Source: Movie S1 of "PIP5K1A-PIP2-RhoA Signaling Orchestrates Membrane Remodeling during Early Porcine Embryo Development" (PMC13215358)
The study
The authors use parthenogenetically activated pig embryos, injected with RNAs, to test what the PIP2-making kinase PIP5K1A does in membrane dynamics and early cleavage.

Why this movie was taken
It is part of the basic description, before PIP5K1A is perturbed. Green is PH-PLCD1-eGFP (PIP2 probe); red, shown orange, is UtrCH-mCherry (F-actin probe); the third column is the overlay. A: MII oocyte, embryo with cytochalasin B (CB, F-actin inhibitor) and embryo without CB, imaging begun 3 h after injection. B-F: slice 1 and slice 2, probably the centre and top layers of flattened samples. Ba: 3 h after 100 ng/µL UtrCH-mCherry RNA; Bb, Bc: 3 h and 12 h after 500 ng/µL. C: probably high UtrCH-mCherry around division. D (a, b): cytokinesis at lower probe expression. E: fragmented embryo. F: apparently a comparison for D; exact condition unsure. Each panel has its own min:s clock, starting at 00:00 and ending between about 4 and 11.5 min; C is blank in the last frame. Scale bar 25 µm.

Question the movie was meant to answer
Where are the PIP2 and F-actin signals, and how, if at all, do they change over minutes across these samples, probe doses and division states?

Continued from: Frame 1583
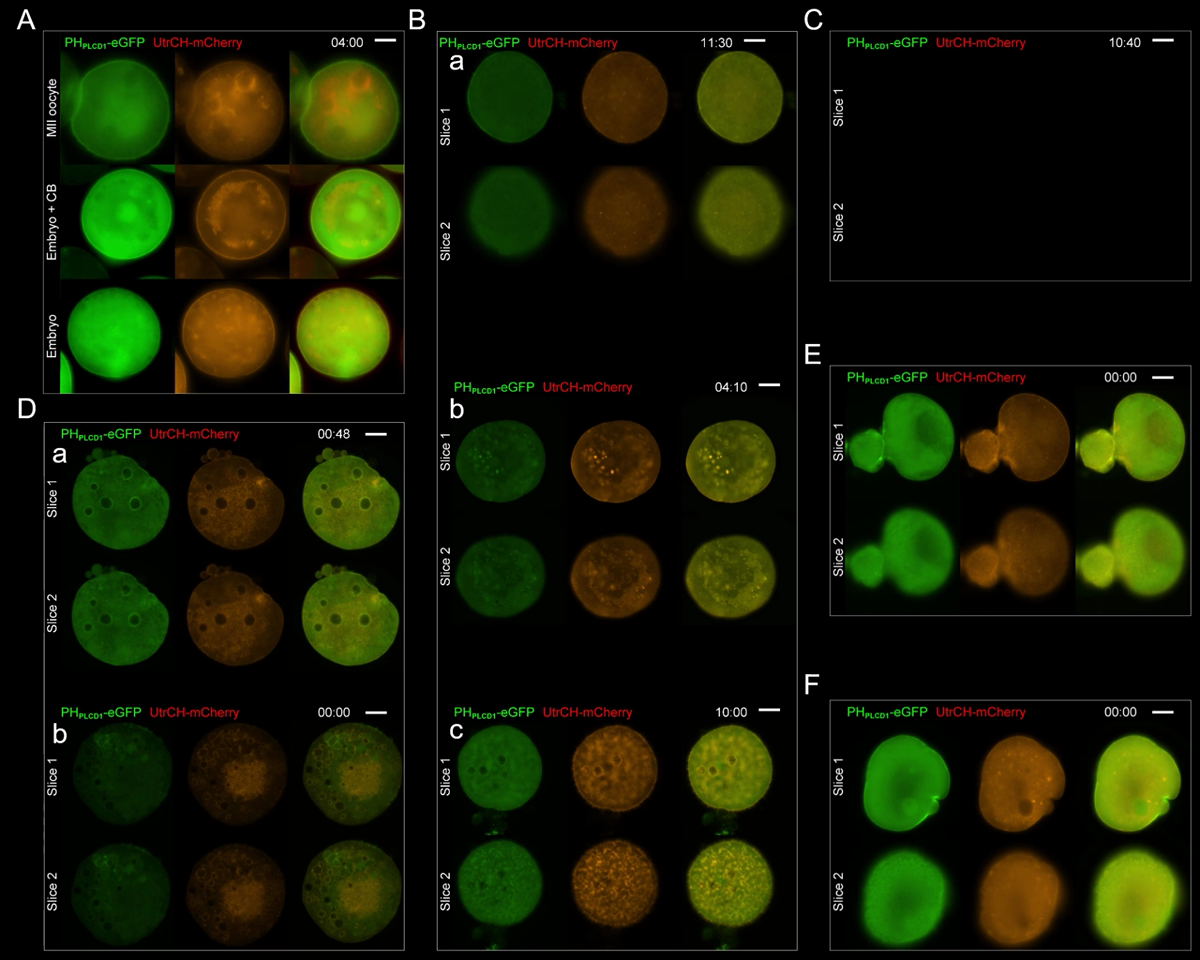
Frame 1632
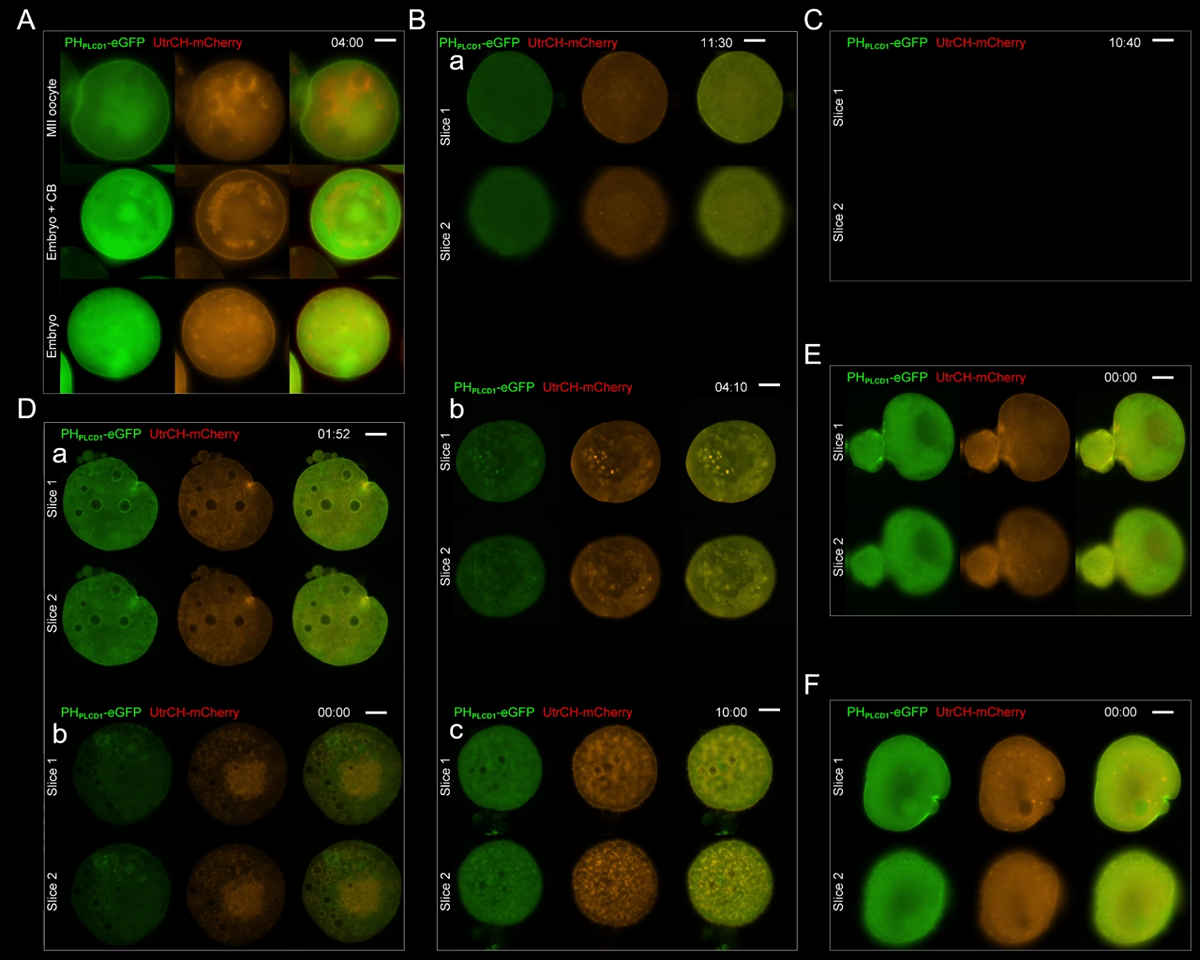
The embryo in D(a) folds its cortex inward on one side, so the slight indentation of 00:48 becomes a distinct cleft by 01:52. The UtrCH focus stays at the inner tip of this cleft in both layers as it deepens, which makes a fold simply drifting into focus less likely and supports local actomyosin contraction pulling the membrane in. The cortex beside the cleft rounds into a shoulder, while the opposite side shows no matching notch, so ingression is still one-sided and partial.

PH-PLCD1 now brightens along the cleft, which earlier showed no clear focus. PIP2 may accumulate here to anchor the contractile cortex, but two closely apposed membranes would also raise the signal. UtrCH became visibly concentrated first, although the weaker PH-PLCD1 contrast prevents firm ordering.

Unlike the broad bend in C, this is a narrow, furrow-like cleft, but whether it completes cytokinesis is still open. The vacuole-like inclusions and surface blebs persist alongside it.

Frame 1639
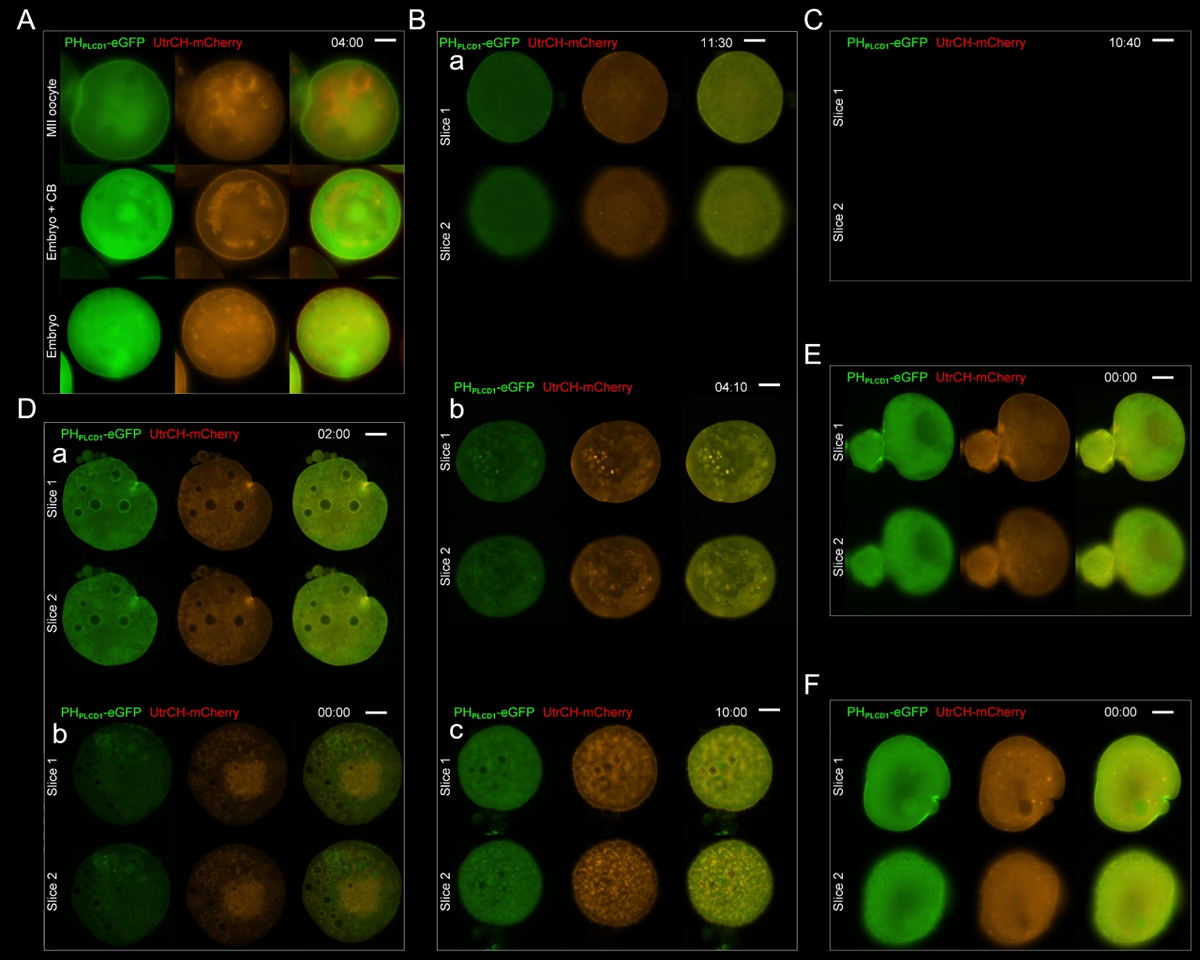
The embryo in D(a) holds its one-sided cleft over these 8 s, with no further ingression that can be resolved. UtrCH stays concentrated at the cleft tip in both layers and PH-PLCD1 still lines the fold, so F-actin and probably PIP2-bearing membrane remain together where the cortex is drawn in. The cleft took about a minute to form, so a few seconds without clear deepening do not show that it has stalled; they show only that it has not sprung back, as might happen if cortical tension had suddenly been lost. The opposite cortex still has no matching notch, and the PH-PLCD1-outlined inclusions and surface blebs keep their positions, so nothing suggests that the whole embryo is contracting or fragmenting.

Completion of cytokinesis remains untested. D(b), E and F are still at 00:00 and add nothing about dynamics yet.

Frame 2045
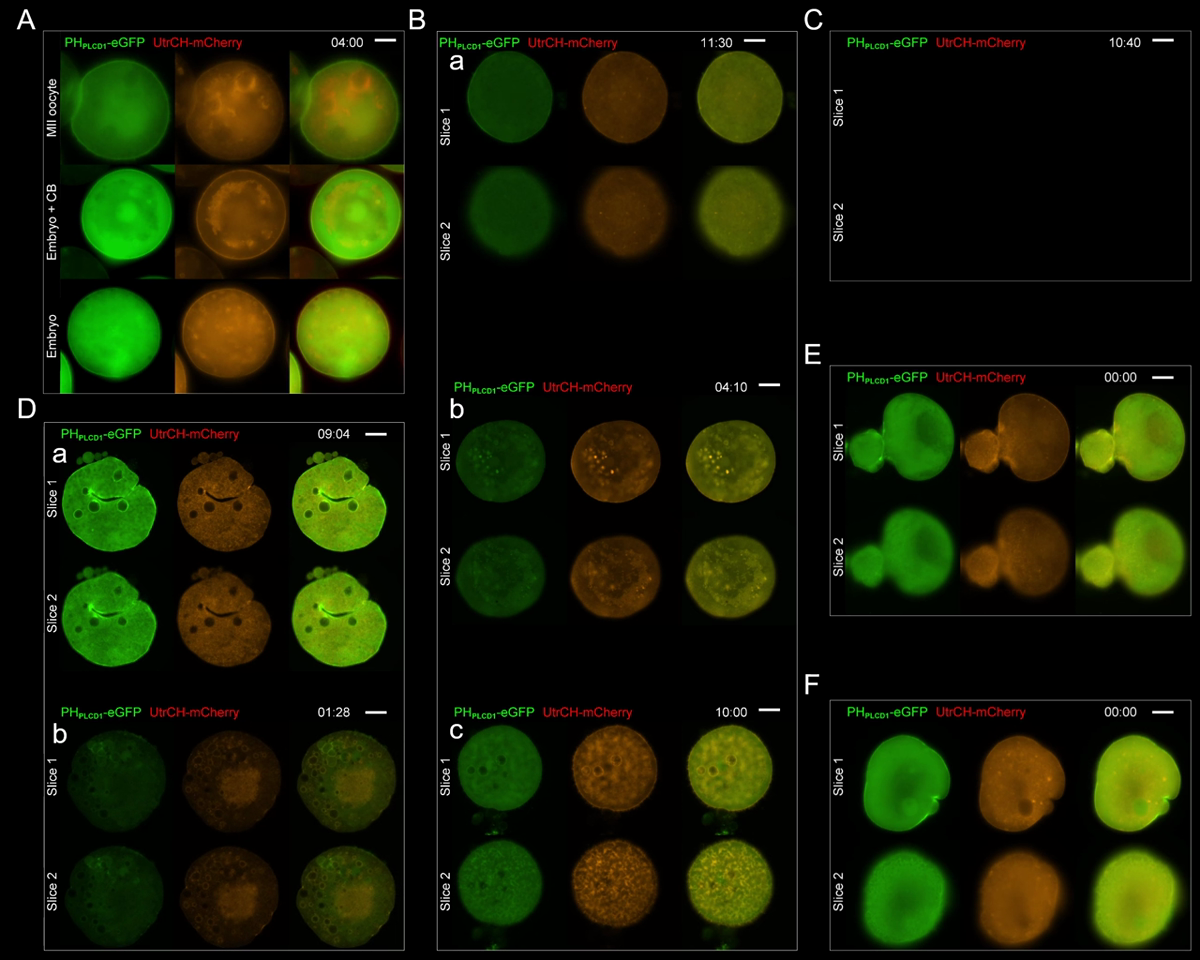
The embryo in D(a) drives its one-sided cleft deep into the cytoplasm between 02:00 and 09:04, much as an ingressing furrow would: its PH-PLCD1-lined tip advances about 50 µm, but a bridge to the opposite cortex remains, so cytokinesis is not seen to finish. UtrCH comes and goes in stages, alike in both layers. The tip focus weakens by 03:12 while PH-PLCD1 there is near its brightest; UtrCH then forms a strong band along the outer part of the cleft, greatest around 04:00 to 05:00, before breaking into spots. A diffuse patch of both probes appears ahead of the advancing tip around 06:16 to 07:50, and its UtrCH then fades. A PH-PLCD1-lined dark gap opens behind the tip by about 04:30, narrows near 07:40 and reopens as a curved slit. Actin may thus be repeatedly assembled and dispersed while PIP2-bearing membrane persists, though apposed membranes also brighten it. The gap may be fluid between the forming cells or a fused vacuole. If its probe level is lower, this modestly supports my overload guess for C.

In D(b), the embryo keeps a central UtrCH-rich zone to 01:28, with UtrCH-rimmed vesicles around it. A UtrCH strip appears on the cortex opposite the vesicle-rich side by about 00:56, and that vesicle-rich side is slightly notched by 01:28, so cortical contraction may be starting.

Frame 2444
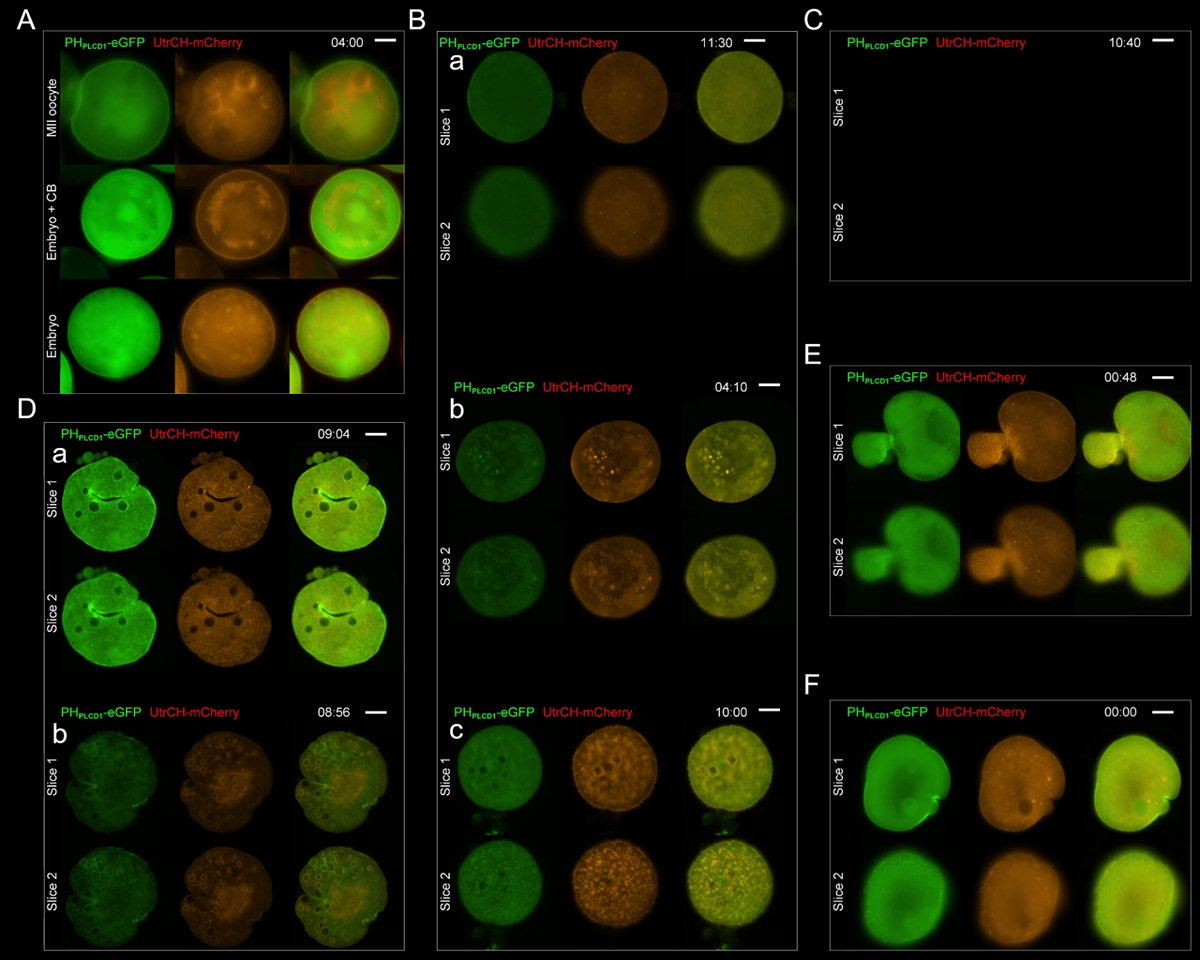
The embryo in D(b) draws its cortex inward at two opposite sites, as in early, unequal cytokinesis. The notch on the vesicle-rich side, shallow at 01:28, becomes a cleft by about 03:12. A thin PH-PLCD1 line, with weaker UtrCH, then grows inward from it to about 20 µm long and meets a bright internal PH-PLCD1 spot beside the central zone between about 07:00 and 08:00. On the opposite side the UtrCH strip strengthens by 02:24 and a notch forms beside it; PH-PLCD1 later persists there as a row of spots while UtrCH weakens. Paired actomyosin contraction, with the two membranes of the cleft pressed together, would explain this, but the clefts have not met by 08:56, so completion is not shown, and fragmentation would also lobe the surface. The central UtrCH-rich zone loses contrast gradually, as if its F-actin disperses or is displaced.

In E, the fragment begins to draw away from the large body within 48 s. Their broad contact tapers into a slightly narrower neck, by about a sixth, while both probes stay enriched there. A PH-PLCD1-bright boundary already crosses the contact at 00:00, so a membrane may lie between them and shared cytoplasm cannot be assumed. Rotation could contribute to the apparent narrowing.

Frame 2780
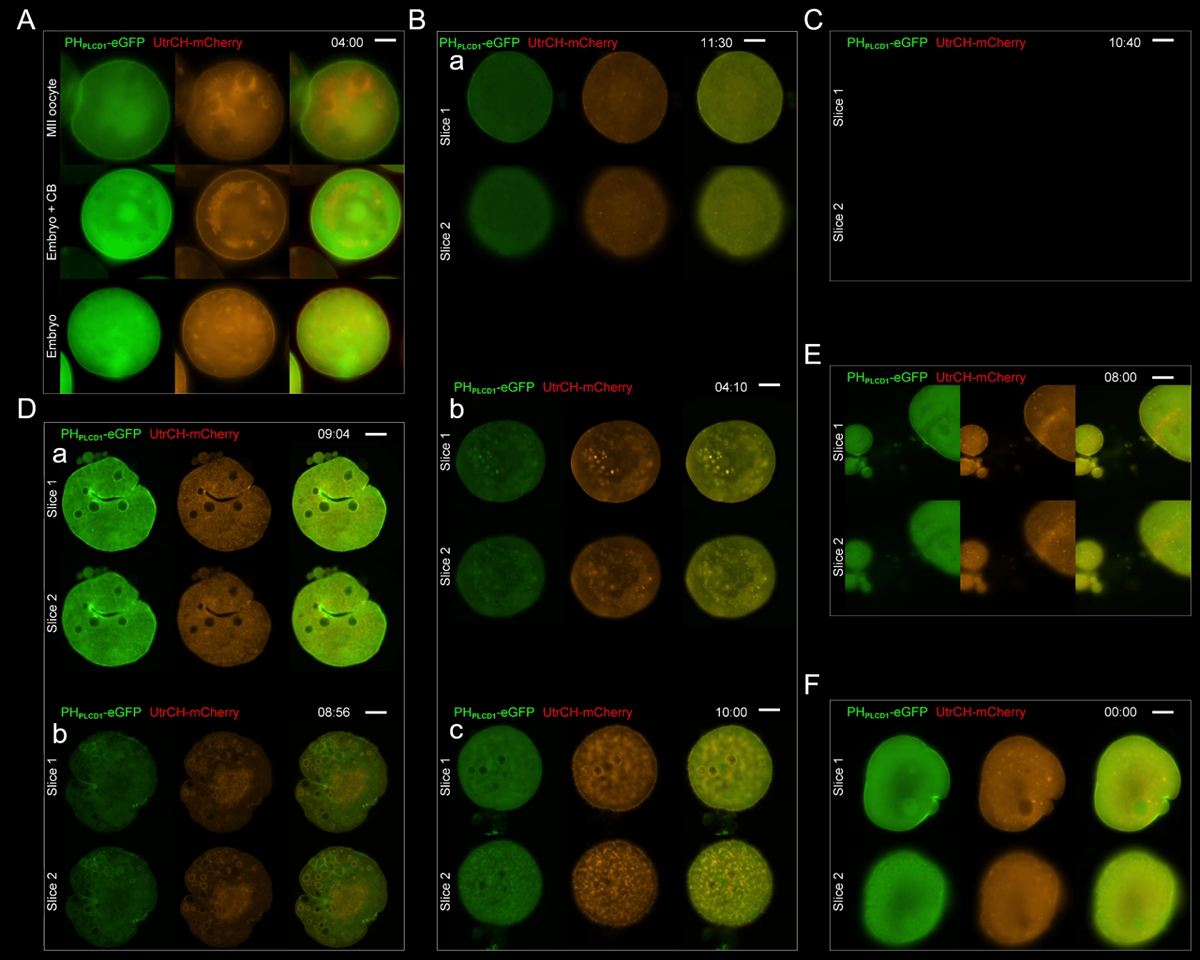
The embryo in E pinches off its fragment, and the fragment breaks up. The neck falls from roughly 35 µm at 00:48 to a thin thread by about 01:36 and is parted by 01:52, when the small piece is already blebbing into lobes. It resolves into one larger and several smaller rounded bodies by 08:00, while the gap to the large body widens and faint particles lie in it.

The large body keeps its outline and probe signal, so its membrane has probably resealed or was already separate. PH-PLCD1 is bright at the former junction from about 02:24. UtrCH, enriched beneath the junction from the start, condenses into a wedge by 03:28 and then extends inward as a band that becomes diffuse by 08:00. The surface there is slightly concave from about 03:30 to 05:10 and then flattens. Actomyosin constriction followed by PIP2- and actin-supported repair would fit, as would a brief furrow-like contraction; myosin and resealing are not shown. A round, nucleus-like PH-PLCD1 outline with a darker centre becomes visible beside the band from about 05:12. The fragment's blebbing suggests its membrane is poorly held by cortex, and such unequal pieces point to fragmentation rather than cleavage. Much of the large body drifts out of view, so its far side is unknown.

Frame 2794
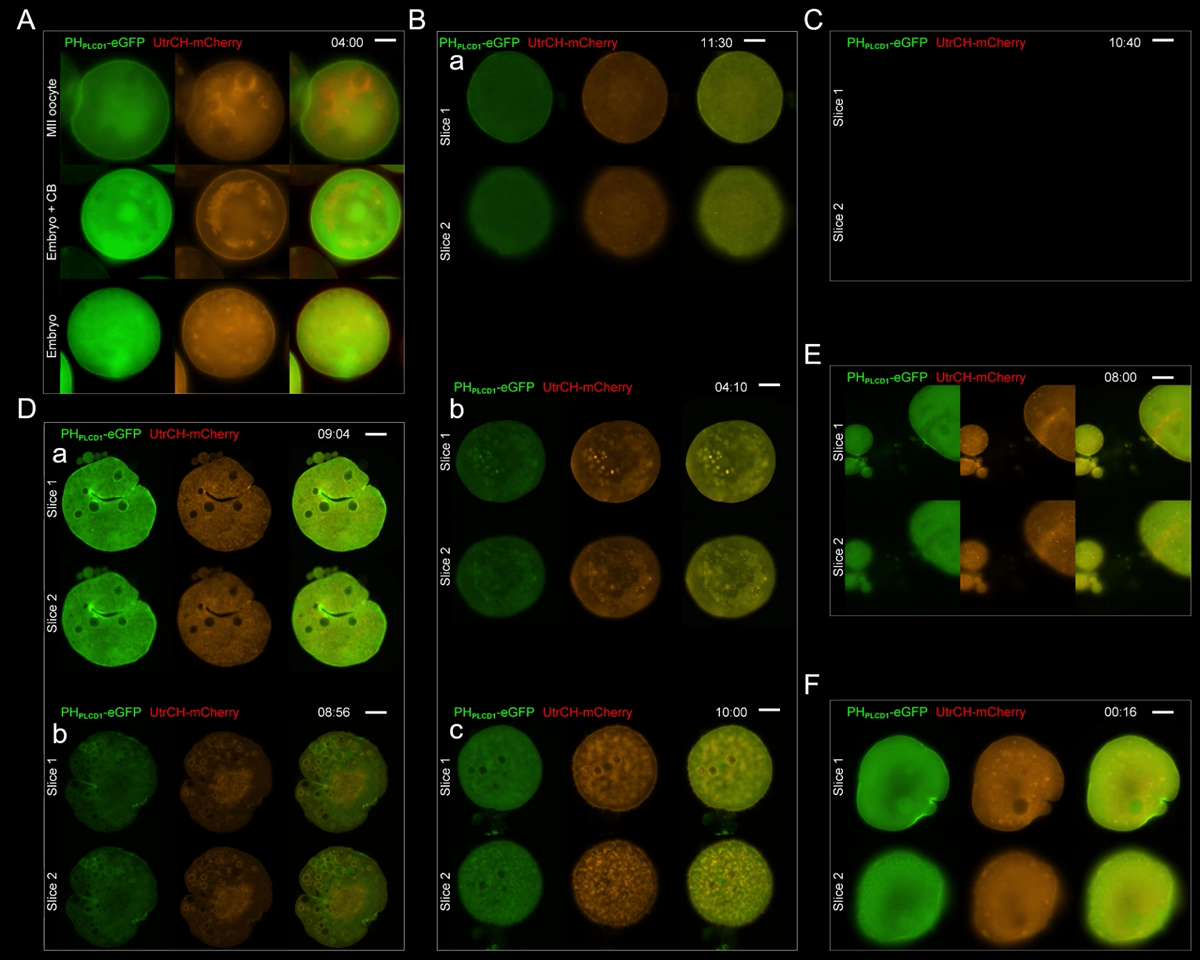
The embryo in F draws its one-sided notch further inward within 16 s, and the cortex just beyond it bulges into a more distinct small lobe. PH-PLCD1 lines the fold throughout and reaches further in as it sharpens, whereas UtrCH shows no equally strong band there. PIP2-bearing membrane is therefore clear at the fold, but a contractile actin ring is not. Local actomyosin contraction or a bleb forming beside weakened cortex could produce this shape, and apposed membranes again raise the PH-PLCD1 signal.

UtrCH foci also become more numerous in the central layer, through F-actin clustering or a slight focus shift. The round body near the notch excludes UtrCH but holds PH-PLCD1, unlike the vacuole-like inclusions in D, which are dark in both. It is probably a nucleus that the PIP2 probe enters. If so, the nuclear envelope is intact, making fragmentation at least as plausible as ordinary cytokinesis.

